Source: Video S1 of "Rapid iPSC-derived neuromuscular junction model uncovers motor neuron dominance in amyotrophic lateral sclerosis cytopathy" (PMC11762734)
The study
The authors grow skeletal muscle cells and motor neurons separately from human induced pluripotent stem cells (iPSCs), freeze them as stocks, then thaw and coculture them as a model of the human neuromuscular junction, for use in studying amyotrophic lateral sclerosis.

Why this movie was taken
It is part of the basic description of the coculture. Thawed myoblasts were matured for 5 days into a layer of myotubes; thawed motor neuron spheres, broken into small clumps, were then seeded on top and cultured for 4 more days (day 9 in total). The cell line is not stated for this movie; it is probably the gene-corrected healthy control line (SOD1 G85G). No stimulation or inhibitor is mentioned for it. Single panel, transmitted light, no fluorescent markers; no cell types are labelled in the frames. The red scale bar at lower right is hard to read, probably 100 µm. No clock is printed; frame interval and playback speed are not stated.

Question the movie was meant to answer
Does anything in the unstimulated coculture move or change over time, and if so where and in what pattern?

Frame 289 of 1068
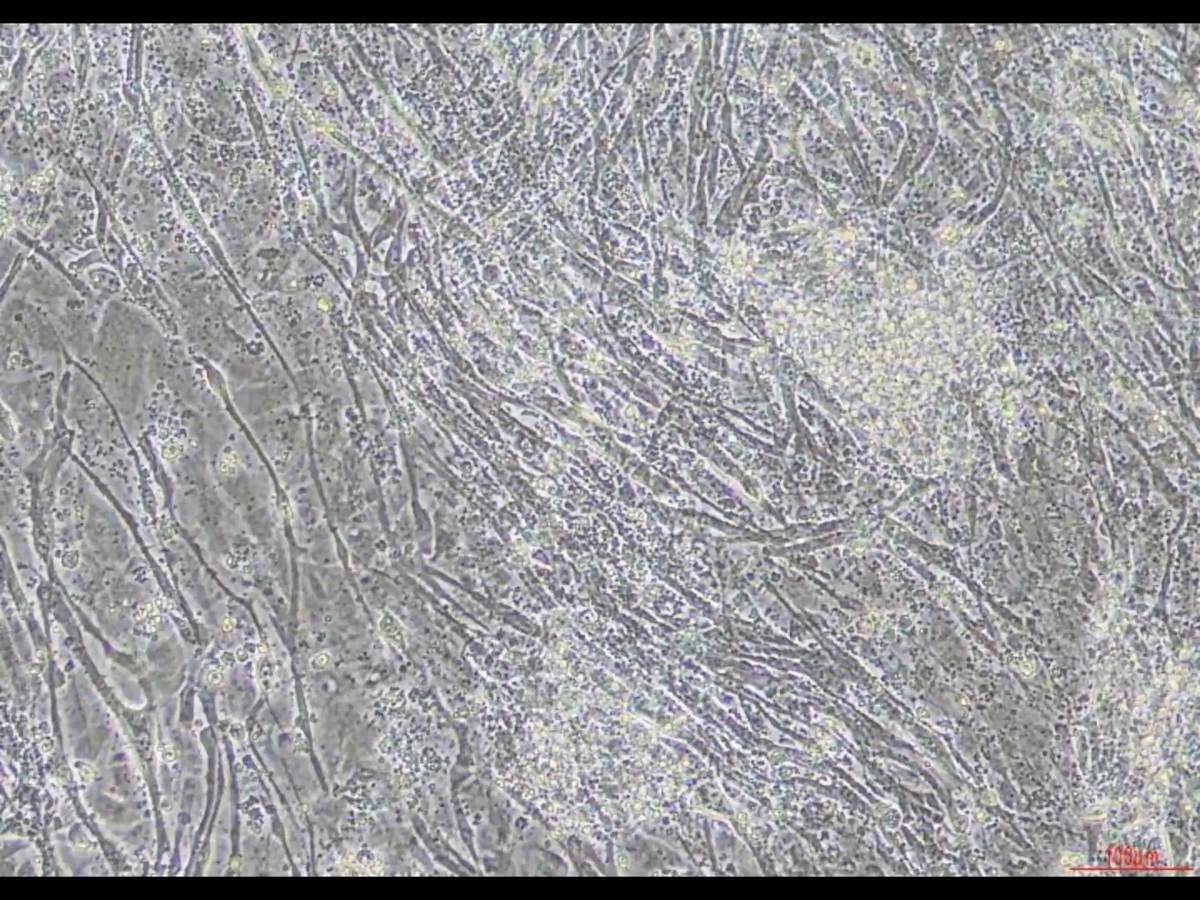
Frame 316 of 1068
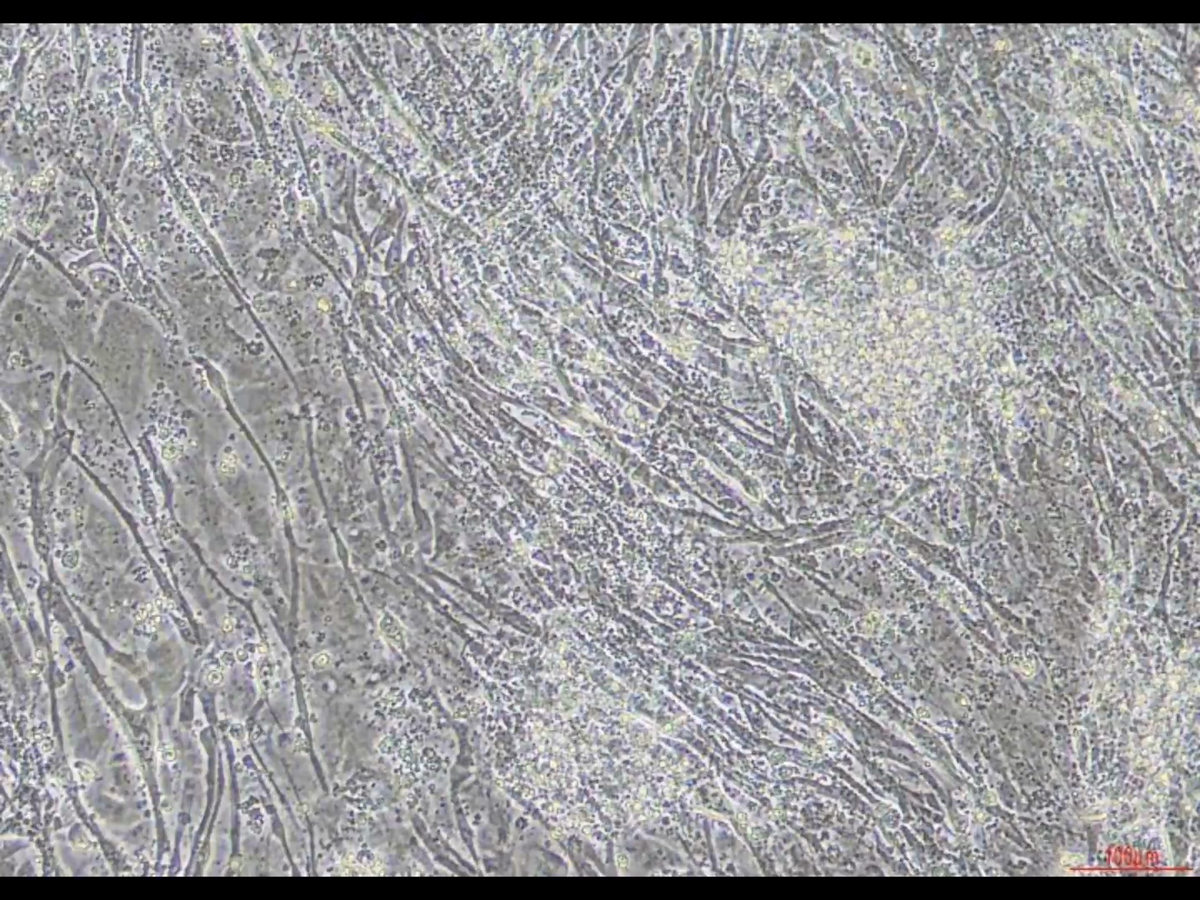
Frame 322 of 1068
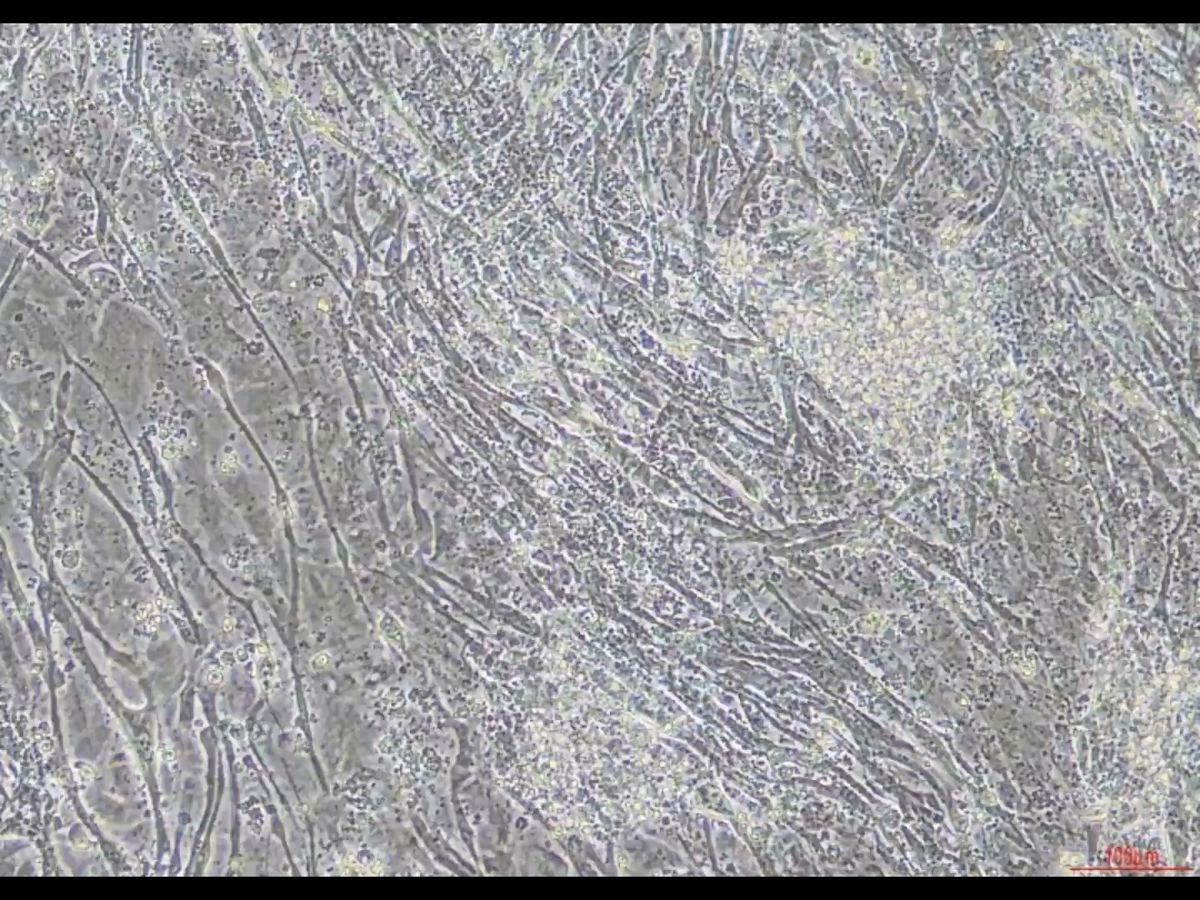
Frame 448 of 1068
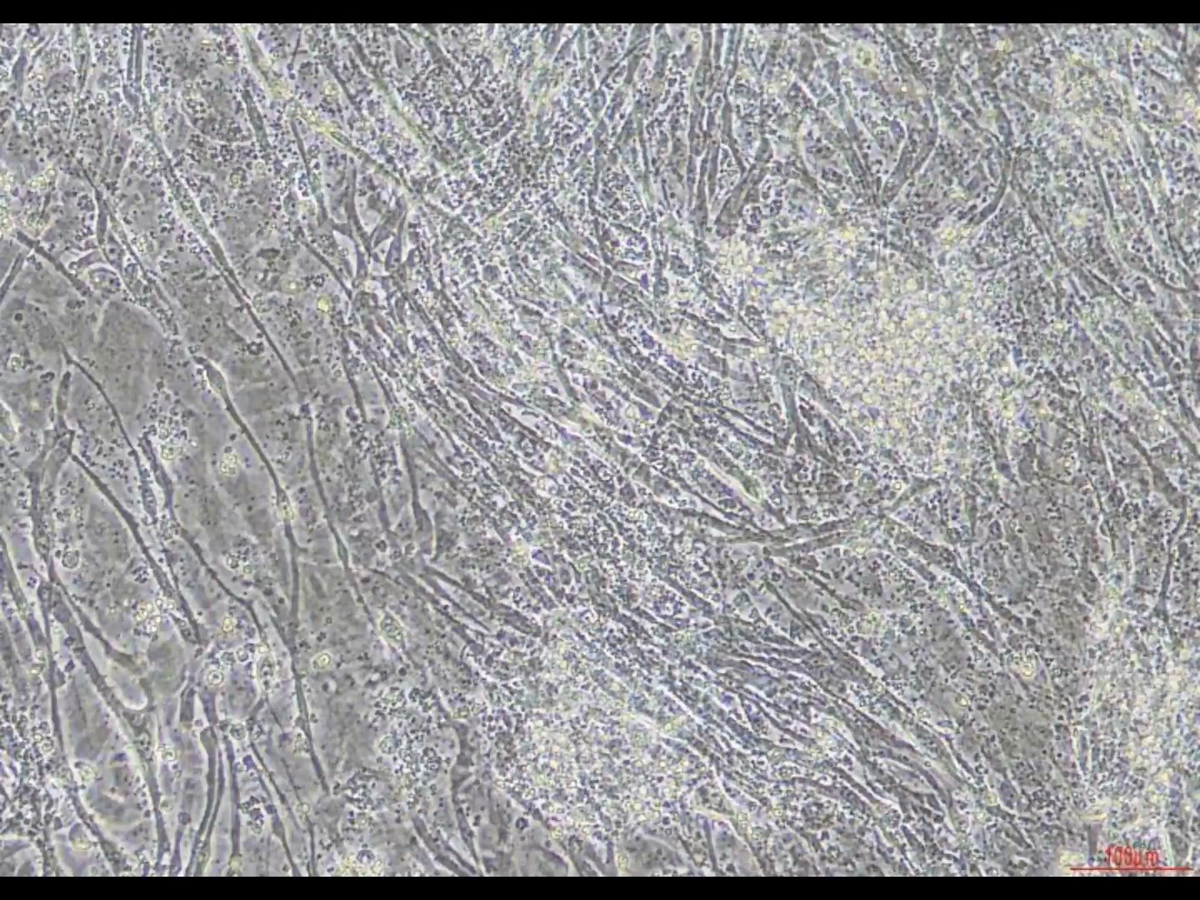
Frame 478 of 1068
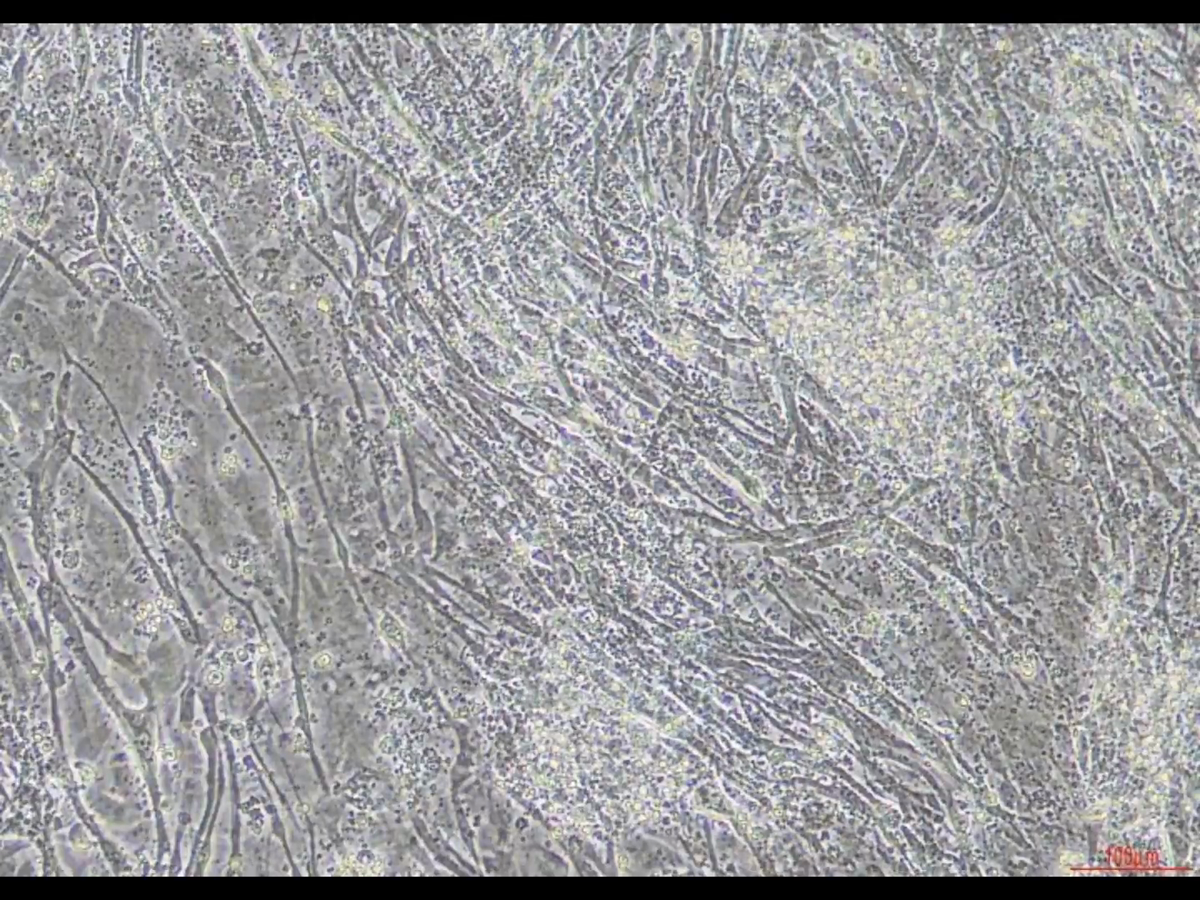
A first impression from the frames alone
Same two fibre groups fire in the same order with the same 12-frame lag twice, and the lag shortens or vanishes the third time. Tracking in the notes shows the strand shortening near frames 181 and 517 by about 3.6 µm, with the outer bundle following about 12 frames later both times. At frame 721 both groups move in the same picture, or at most one picture (about 6 frames) after the weak mid-band pull at 715. If playback is near real time, 12 frames is about 0.4 s, too slow for one action potential crossing the gap. Purely passive stretch would be expected to act almost at once, so it fits poorly. A repeatable delay that can collapse suggests delayed recruitment (slow calcium spread, stretch activation, or motor input building to threshold) which a stronger or shared trigger can bypass. The link is inference: the lag repeats only twice and is sampled in steps of about 6 frames.

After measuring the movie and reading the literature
Two muscle fibre groups contract in repeatable sequence
In one film of an unstimulated dish of human muscle fibres and motor neurons, a fibre strand contracted and a separate neighbouring group followed about 12 frames later (0.4 s if played in real time) in two of the strand's three contractions; in the third, much larger event both moved within six frames, and the cause was not tested.

What drives the order could not be tested: no neuron is visible, no blocker is mentioned for this film, and the other four movies opened show no clear spontaneous contraction to compare.

What is seen is solid but small. The coculture contracts in discrete fibre groups in five episodes. Tracking separates a mid-band strand, A, from a lower outer bundle, B, each shortening toward its own still point. Two more units, C beside B and E at the left edge, move in patterns uncorrelated with these.

A contracts in three episodes. In two, B follows two images later: A by 181 and B by 193; A by 517 and B by 529. While A is near or at full shortening B's strain is zero to within 0.1 px, then jumps to about 4 px against noise near 0.1. New images come only every six frames, so the lag is 12 with limits of 6-18; the first-image fractions (0.77 and 0.78; 0.58 and 0.69) are close but do not prove equality. In the third, A, B, C and a wide area move in one image at 721, six frames after a weak pull that only partly resembles A. The lag there is 0-6 frames, and the fit is poor (58-67%).

The first reader missed that C contracts alone at 379 with no response in A or B, and that event three is far larger.

Passive drag is excluded: B starts late and draws in from both ends. Stretch triggering is weakened by C's single solo event, not excluded, since A's pull reaches tissue near B. A fixed A-to-B path is weakened by one shorter lag in three, and by published spread times of about 20 ms or less, provided playback is near real time; S8 hints at this within about 1.5-fold at an assumed 30 fps, but S1 is uncalibrated. A shared drive, perhaps motor neuron bursts, is the best guess at 45%. Against it, muscle alone also contracts and day 9 junctions are called immature. Chance is unlikely (P = 7e-5 with three pairs; roughly 0.003 by hand with the two clear ones) but both tests are post hoc.

The paper says only that contractions occur; its traces cannot show order. The nearest paper opened, PMC6190753, already shows reproducible multi-unit firing order in myotube cultures within about 20 ms. What remains new is a slower contraction lag, seen twice in one film.

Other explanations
1) Direct muscle-to-muscle spread from A to B (gap junctions, partial fusion, slow calcium), about 25%. For: neighbours, A first in 2 of 2 clear pairs with the same two-image lag. Against: electrical spread in aneural myotube cultures takes about 10-20 ms across a chip (PMC6190753) or runs at 150-200 cm/s (PMC5095645), too fast unless playback is far from real time; a slow calcium route is not excluded; the lag collapses in event three.
2) Stretch activation of B by A's pull, about 13%. For: A's lower end reaches near B's upper-left end, and a halo of dragged tissue extends to about (700,560), close to B. Against: C shortens 4.6 px beside B at 379 without triggering it (1 event); strain along B before onset is under 0.1 px. Not excluded.
3) Independent units coinciding by chance, about 10%. Against: P = 7e-5 with three pairs, roughly 0.003 with the two clear pairs; both post hoc.
4) Codec delay of B's onset, about 3%. For: 42-62% of B pixels are unchanged at 181-187. Against: 3-5 px shifts appear at once elsewhere (C from 0 to 4.6 px at 379), and B's tracked strain is flat.
5) Passive drag of B, under 2%: excluded by the two-image delay and B's own convergence point.

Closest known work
Nearest: PMC6190753 (opened by keyword), high-density recordings of primary myotubes. Same: pieces of tissue reproducibly spike together, repeatable propagation profiles. Differs: electrical, delays 12-21 ms across the chip, varying direction. Left as new here: only a contraction-level, roughly 12-frame ordered lag between two fibre groups in a human iPSC coculture, seen twice in one film.
PMC5095645 (opened by keyword): aneural rat myotubes, synchronous bursts, evidence of electrical coupling; milliseconds, no sequential contraction.
PMC7599749 (opened by keyword): human myotubes with rat spinal explant; individual then synchronous contractions, stopped by cholinergic block; no inter-group lag in passages read.
PMC10730704 (opened by keyword): human self-organising NMJ culture; neurons drive synchronous contraction, curare blocks; no lag in passages read.
PMC8647380 (opened by keyword): muscle calcium oscillations in human coculture; no lag in the passage read.
PMC4672046 (opened): keywords returned nothing useful. PMC11222430: abstract opening only.

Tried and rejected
Drift or focus jump: quiet regions stay still. Codec refresh as onset: rejected, but the refresh at 221 coincides with a faster drop of B (3.91 at 219 to 2.76 at 225), so relaxation times in episode 1 are not fully trustworthy, and A and B keep about 1 px of residual shortening for tens of frames. Passive drag: rejected. The 715 pull as a small A contraction: not established. B in episode 3: C alone gives 0.02 px on the B axis, and B's tail (3.27 at 751, 2.76 at 757) resembles episode 2 (3.43 at 553, 2.80 at 559), so B probably took part; against this, B's left end moves 3.81 px instead of about 1.3 and the fit explains only 58-67%, so its onset there is uncertain. Episode 2 also needs a small share of the 715 template (0.08-0.18, R2 0.81-0.96), so it is not an exact copy of episode 1. Ordered contraction in S8/S9/S12/S13: none found. A first template fit failed on a missing key and was redone.

